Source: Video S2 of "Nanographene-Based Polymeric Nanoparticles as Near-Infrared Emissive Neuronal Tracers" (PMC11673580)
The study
The authors make water-dispersible polymeric nanoparticles (about 20 nm) containing the fluorescent nanographene DBDNC, and test their optical properties, photostability, toxicity and handling by cells, first in the human embryonic kidney line HEK293T and then in cultured mouse sensory neurons.

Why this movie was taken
It is part of the tests in HEK293T cells that preceded the neuron work. DBDNC nanoparticles (red) were added to the culture medium at 5 µg/mL, and the cells were filmed live by confocal microscopy 6 h after loading. LysoTracker Green (green), which labels lysosomes, was added 30-45 min before imaging. Yellow is where red and green overlap. The grey background appears to be a transmitted-light image, though the paper does not say so. Single panel, scale bar 10 µm. No clock is printed; the methods give about 1.2 s per frame for live imaging in general, but the interval for this movie is not stated. A mouse pointer visible in the picture is not part of the sample.

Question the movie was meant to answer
Where is the nanoparticle signal relative to the lysosome label, and how do the labelled spots behave over time?

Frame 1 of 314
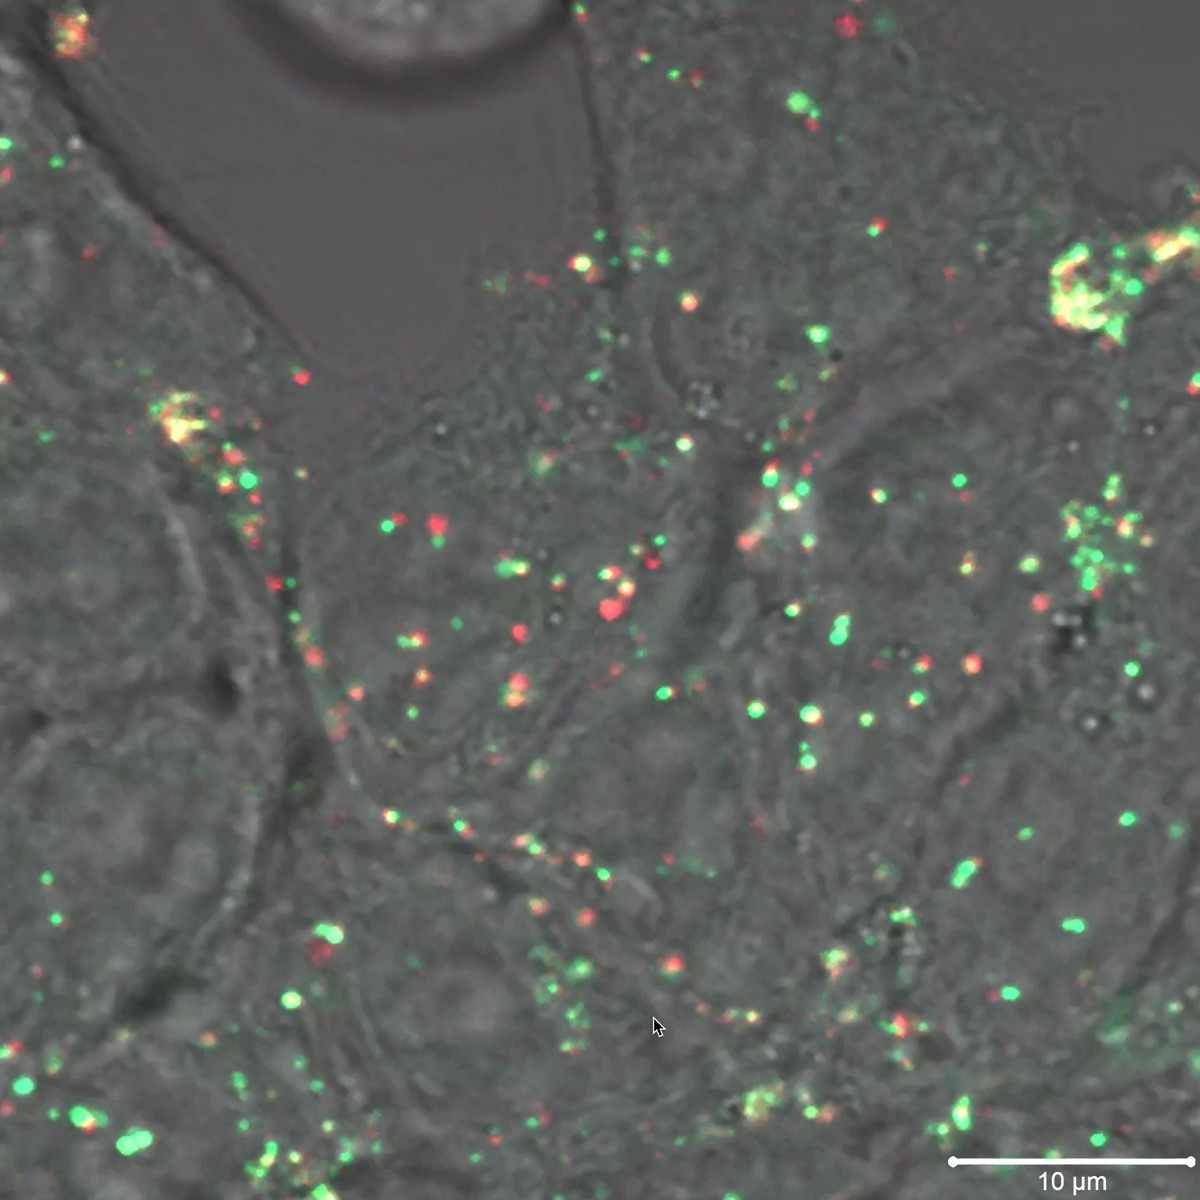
These HEK293T cells, packed in a nearly continuous sheet beside cell-free gaps, are sorting swallowed nanoparticles through their endocytic system. In mammalian cells generally, cargo of this size enters in membrane vesicles, passes through early and late endosomes that V-ATPase pumps acidify, and reaches lysosomes, while motors carry these organelles along microtubules. LysoTracker is a weak base that becomes trapped in acidic lumens, so it reports low pH and can mark late endosomes as well as lysosomes. Single 20 nm particles are below the resolution limit, so each bright DBDNC spot is probably a vesicle holding many particles or an aggregate.

Six hours after loading, delivery to acidic compartments is substantial but incomplete. The two labels coincide in dense vesicle clusters and in many scattered puncta, yet some puncta carry only DBDNC, and others only LysoTracker. The DBDNC-only spots may be early or poorly acidified endosomes, or particles still at the surface, especially those strung along cell borders; the LysoTracker-only spots are acidic organelles with little detectable cargo. Many puncta sit side by side, which could mean touching vesicles or, if the channels were scanned in turn, one vesicle that moved between scans. The movie can test this: shared cargo should travel together.

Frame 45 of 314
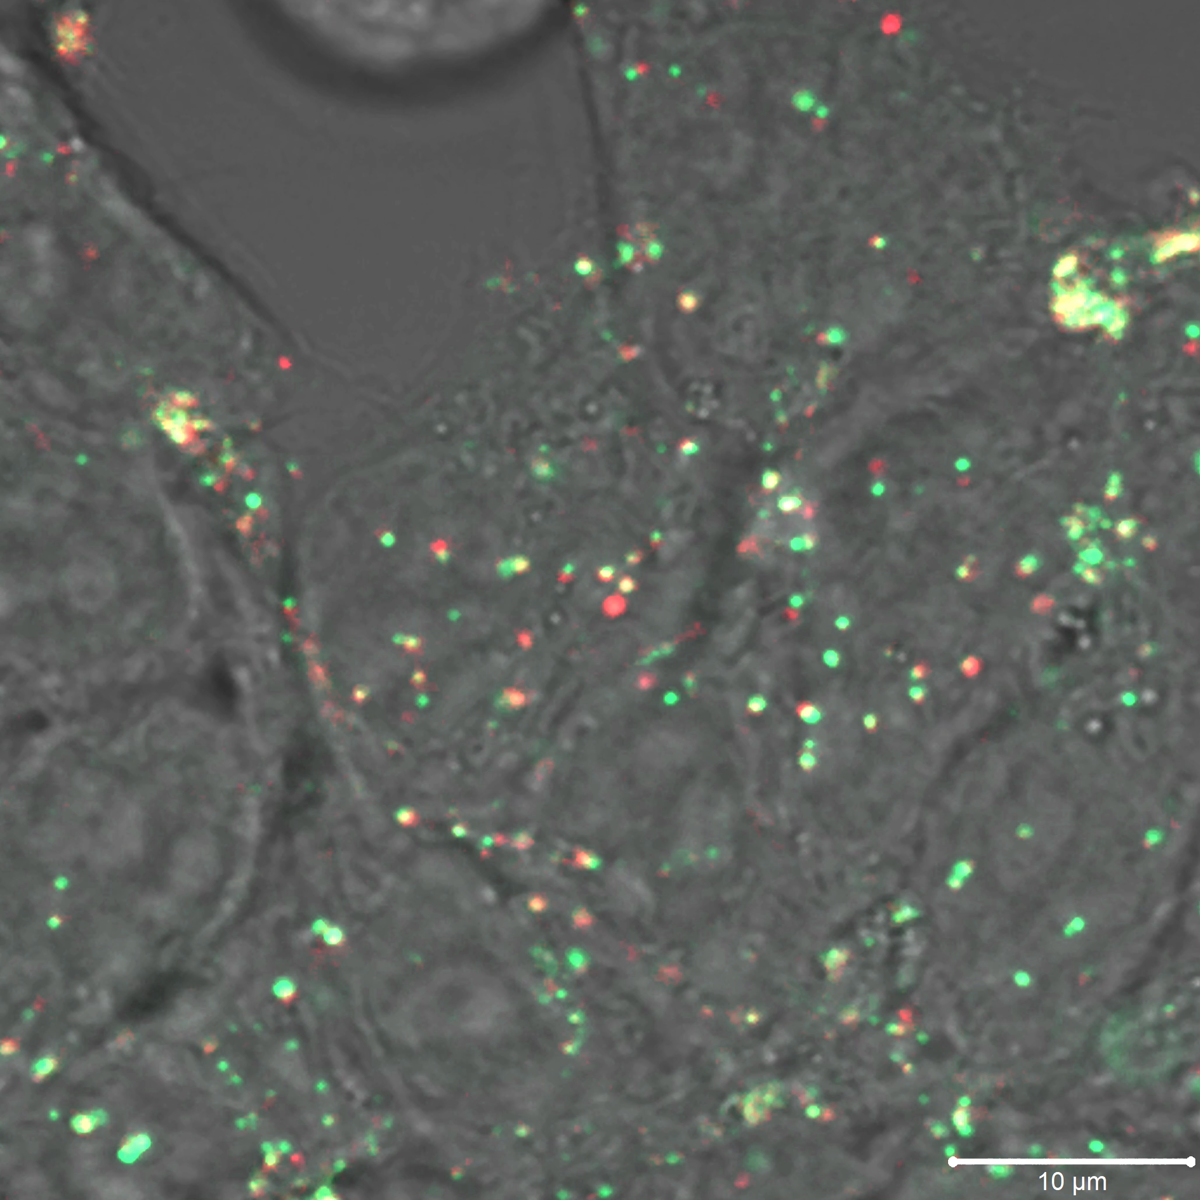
The endosomes and lysosomes are mobile but mostly local. Every vesicle is identical through at least frame 38 and shifted by frame 45; living cells do not freeze, so this is probably a held opening image, and all the movement falls in the last few frames.

In that short time many scattered puncta shifted by about 0.5-2 µm, including a DBDNC-only spot near the upper cell margin. Others barely moved, such as the large DBDNC-only body and several double-labelled puncta. The dense clusters rearranged internally but stayed put. This mix fits brief motor-driven runs on microtubules among tethered or crowded organelles. A LysoTracker doublet now appears as two separate spots, probably touching lysosomes that parted, though fission is possible.

In the central cell, a LysoTracker streak and a DBDNC streak lie end to end along one line, and a formerly overlapping punctum now shows its labels apart. Fast vesicles caught in successive scans could explain both, so some apparent separation may hide shared cargo.

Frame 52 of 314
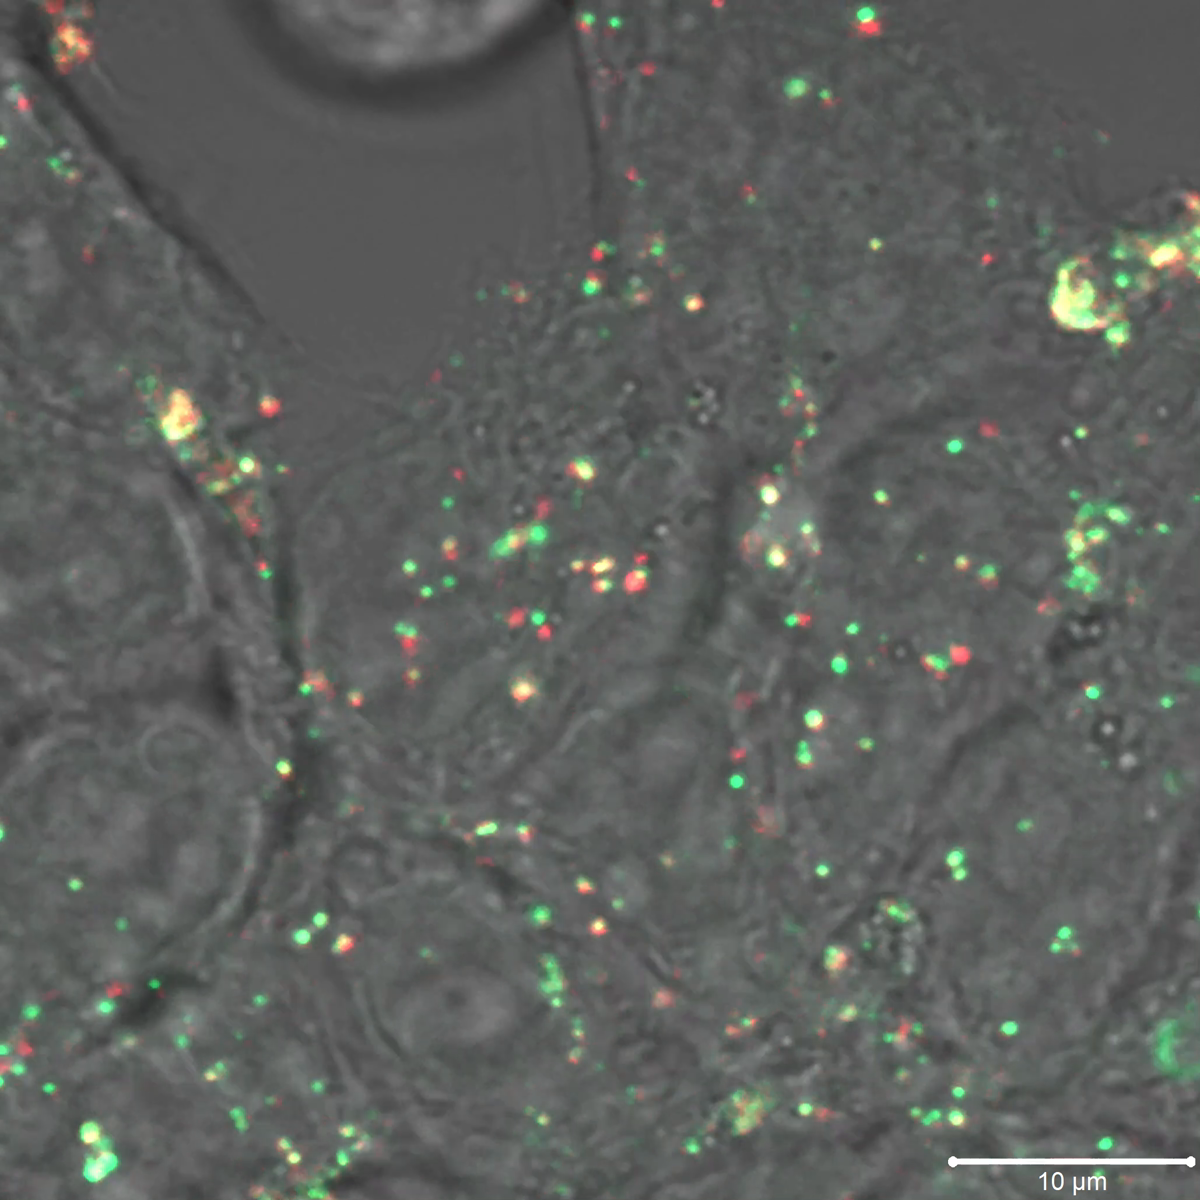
The cells keep trafficking their endolysosomes in two modes: short jumps by many small puncta, and slow creep by larger bodies. Near the nucleus of the central cell, a LysoTracker-positive organelle ran about 2 µm toward a parked double-labelled one; an image later the parked organelle's site was empty and two acidic bodies lay touching nearly 3 µm further on, then only one was in view. At least two organelles probably shared one microtubule strip, so the apparent reversals cannot be pinned on a single vesicle. The large DBDNC-only body crept about 1.3 µm past its neighbours, so its earlier stillness was only a pause; an overlapping patch now sits on its edge, from a touching acidic vesicle or incipient mixing. Right of the central cell, another bright DBDNC body lost the faint LysoTracker core it began with, through an acidic partner leaving, loss of acidity or dye fading.

Other organelles changed partners. Two bright acidic bodies at lower left drew together gradually until they touched, while the LysoTracker doublet below the central cell came apart. At the upper margin, a DBDNC spot now abuts a LysoTracker spot. Such contacts could precede cargo transfer, but fusion is not shown. The best evidence for shared cargo is a double-labelled body in the central cell, whose labels stayed close together while it barely moved. The dense clusters also persist, like storage sites.

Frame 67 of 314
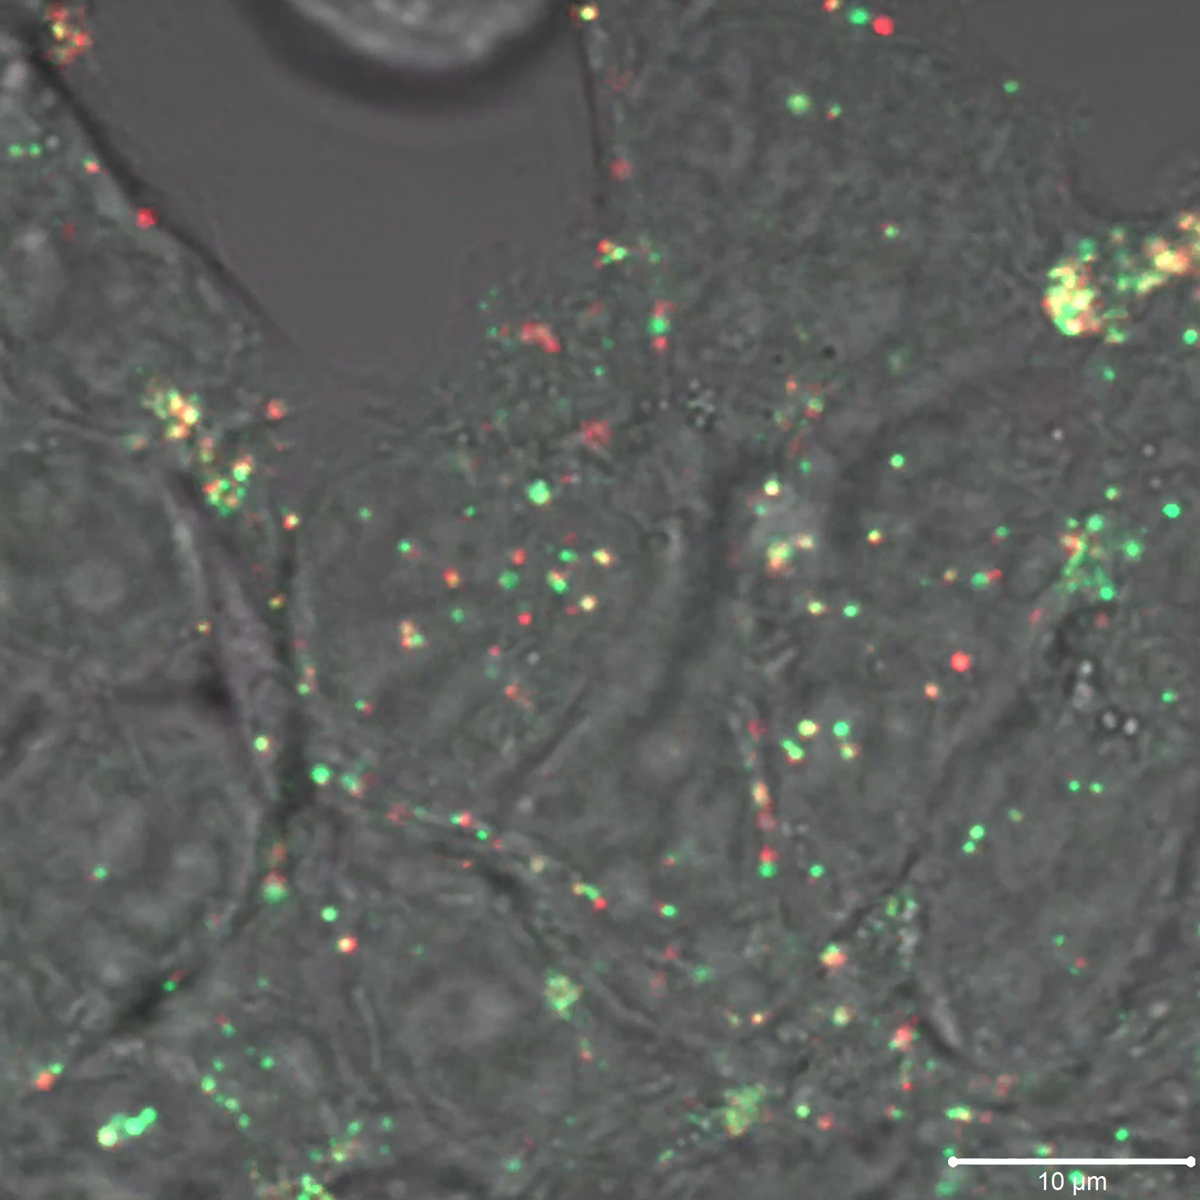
The cells keep their endolysosomes in circulation, and most contacts between acidic organelles and nanoparticle carriers prove temporary. At the upper margin, the DBDNC and LysoTracker spots that had abutted now lie about 1 µm apart. The large DBDNC-only body in the central cell touched acidic vesicles on its edges until about frame 55, then left them, ran about 2 µm and faded from view by frame 62, probably out of focus; those contacts were therefore not visible mixing. The double-labelled body I cited as the best evidence for shared cargo lost its LysoTracker signal and dimmed to a DBDNC spot, while a blurred acidic patch appeared about 1 µm away; an acidic neighbour probably left, though loss of acidity or focus drift is possible. A steadier candidate is the body just below the central cell, which kept both labels and hardly moved.

The lower-left acidic bodies stayed joined while turning and shifting together, suggesting tethering; their lobes remain distinct, so complete fusion is not shown. Labelled vesicles now form files along the border below the central cell and along a second line to its right, probably confined to thin peripheral cytoplasm or sharing microtubule tracks. The dense clusters persist, although the left one has loosened into separate puncta.

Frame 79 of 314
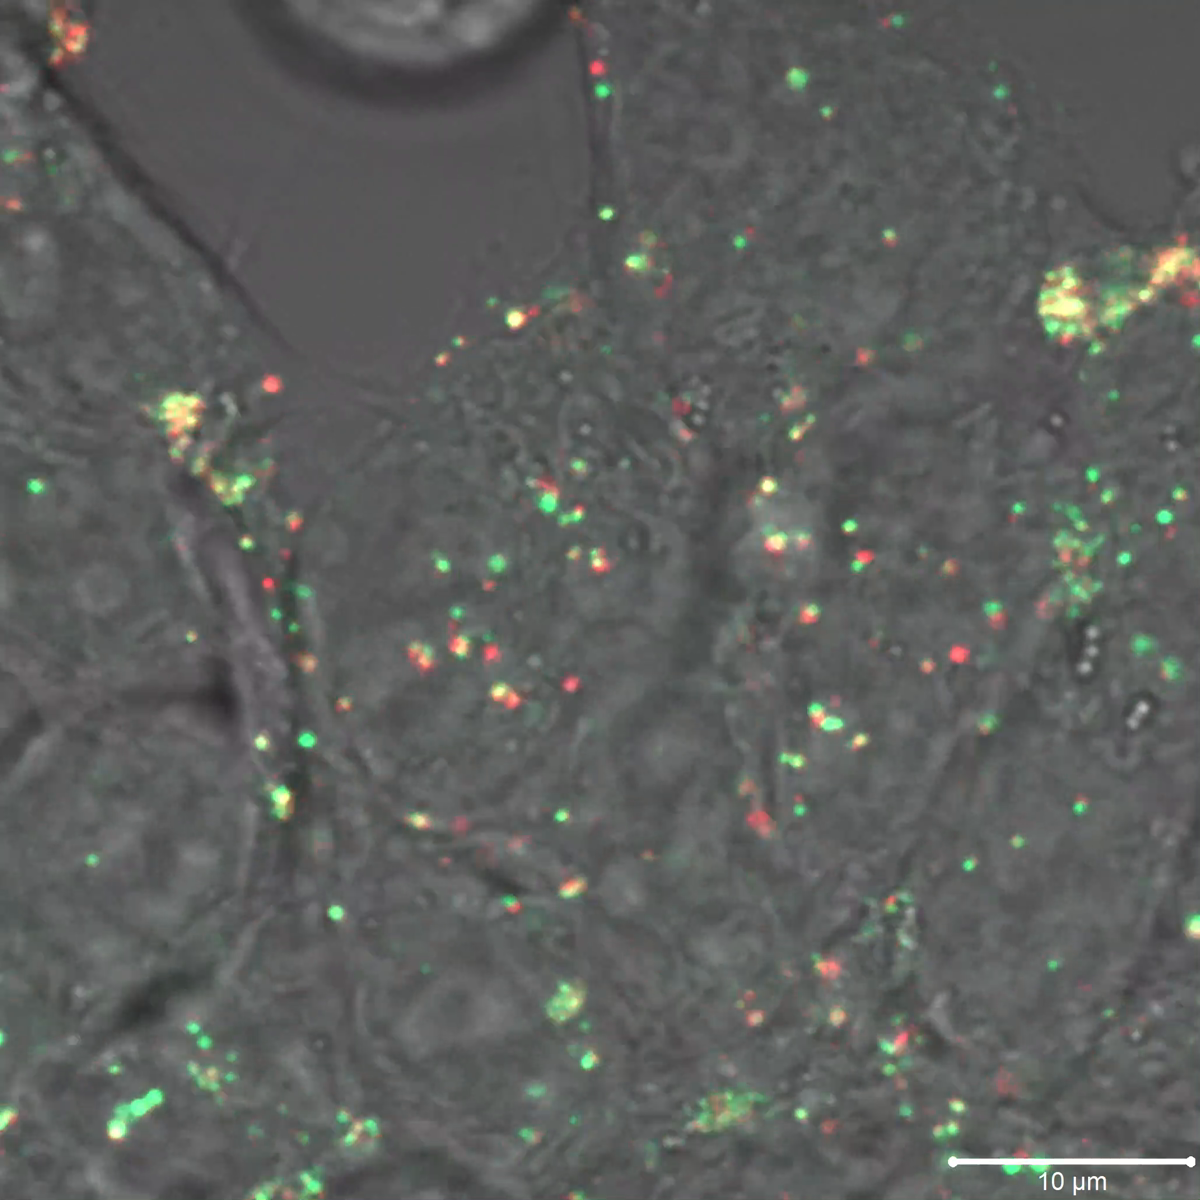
The cells are bringing nanoparticle carriers and acidic organelles together, and some pairings now last several frames. In the central cell, a DBDNC spot and a LysoTracker spot came side by side early in the interval; by the next few frames that site held a compact double-labelled body, still there now beside an older one. This is the pattern expected if a late carrier docks with or fuses to a lysosome, though brief "kiss-and-run" contact or tight tethering would look the same at this resolution. The DBDNC body that had lost its LysoTracker signal also gained a new partner: an acidic spot came within about 1 µm by frame 72, abutted it by frame 76 and is still there. At the junction left of this cell, several vesicles of both kinds gathered into a short column that shrank to one double-labelled spot; some members probably moved away or out of focus.

The bright DBDNC-only body to the right stayed LysoTracker-negative and nearly still. The files of vesicles along the borders thinned, so they were passing traffic rather than fixed stores. The left dense cluster tightened again, making its loosening a fluctuation, and the lower-left lobes remain distinct.

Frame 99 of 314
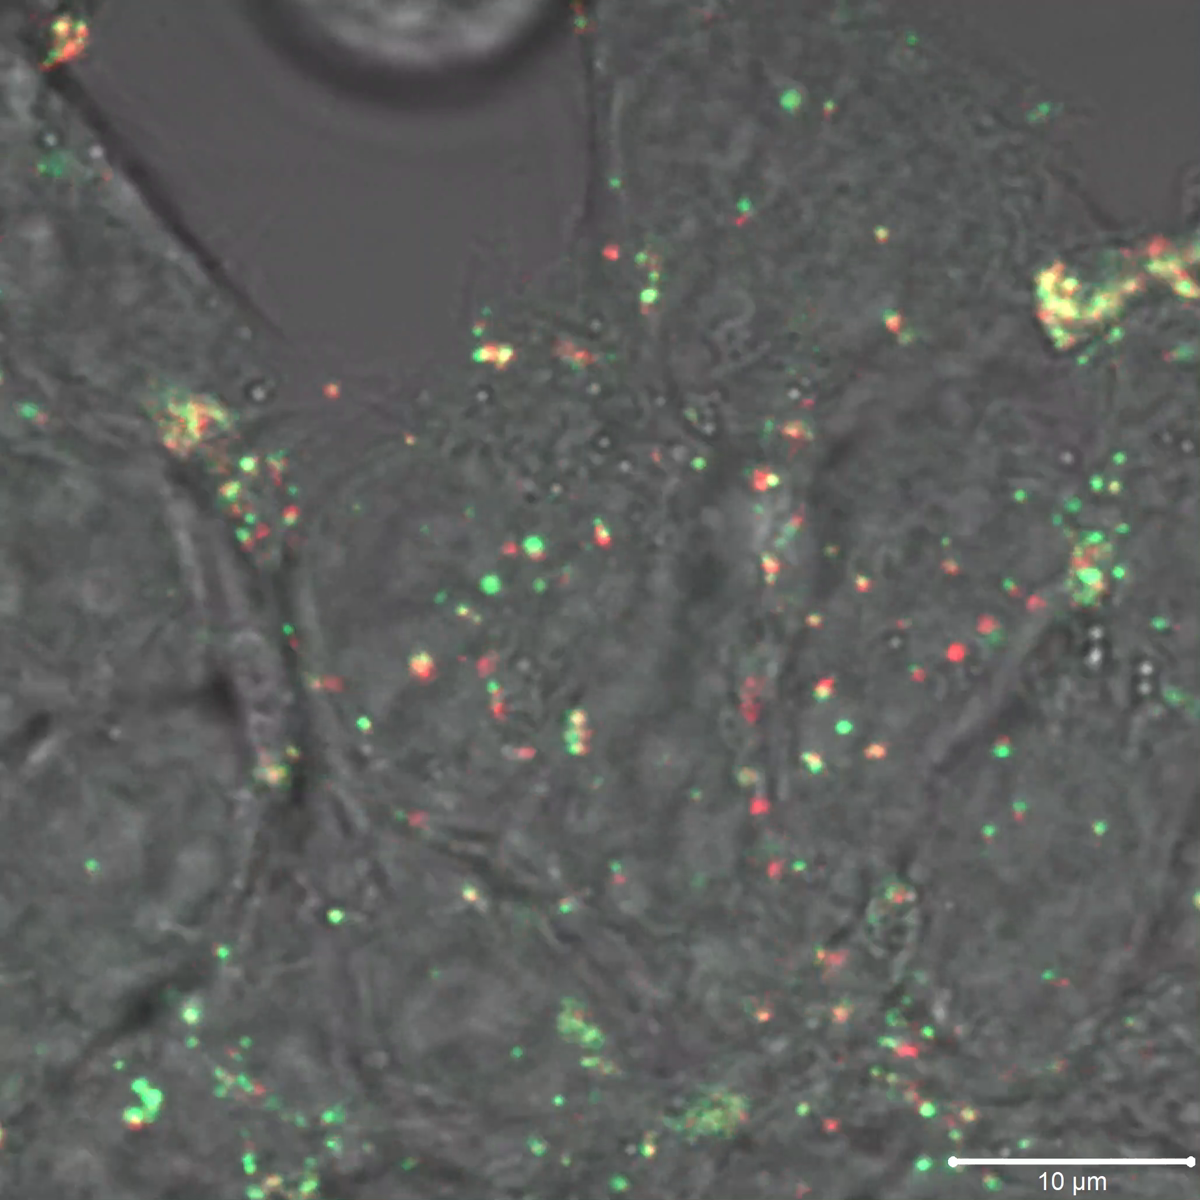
The cells go on moving cargo carriers and acidic organelles along shared routes, but few pairings hold. In the central cell, the newer of the two neighbouring double-labelled bodies travelled about 2.6 µm: it left its site by frame 83, still carried an acidic spot on its edge at frame 84, appeared as a large DBDNC-bright body without LysoTracker at frame 85, and was gone by frame 91, probably out of focus. The carrier thus shed or lost its acidic partner while moving, which argues against lasting fusion. The older body barely moved and kept both labels throughout, the strongest sign here of nanoparticles in an acidic compartment. Just beside these, the DBDNC spot that regained an acidic partner kept it to about frame 98, the two lobes always distinct; by frame 99 the nearest acidic spot lay about 1 µm away. Prolonged contact can therefore end without visible merging.

Two bright acidic bodies nearby stayed without clear DBDNC signal. Around frame 92 they stood in a diagonal file with smaller vesicles of both kinds, probably on one microtubule bundle, and the file then loosened. To the right, DBDNC-rich spots lined up toward an acidic cluster around the persistent LysoTracker-negative body, but delivery was not seen. The lower-left acidic chain curled up, still lobed.

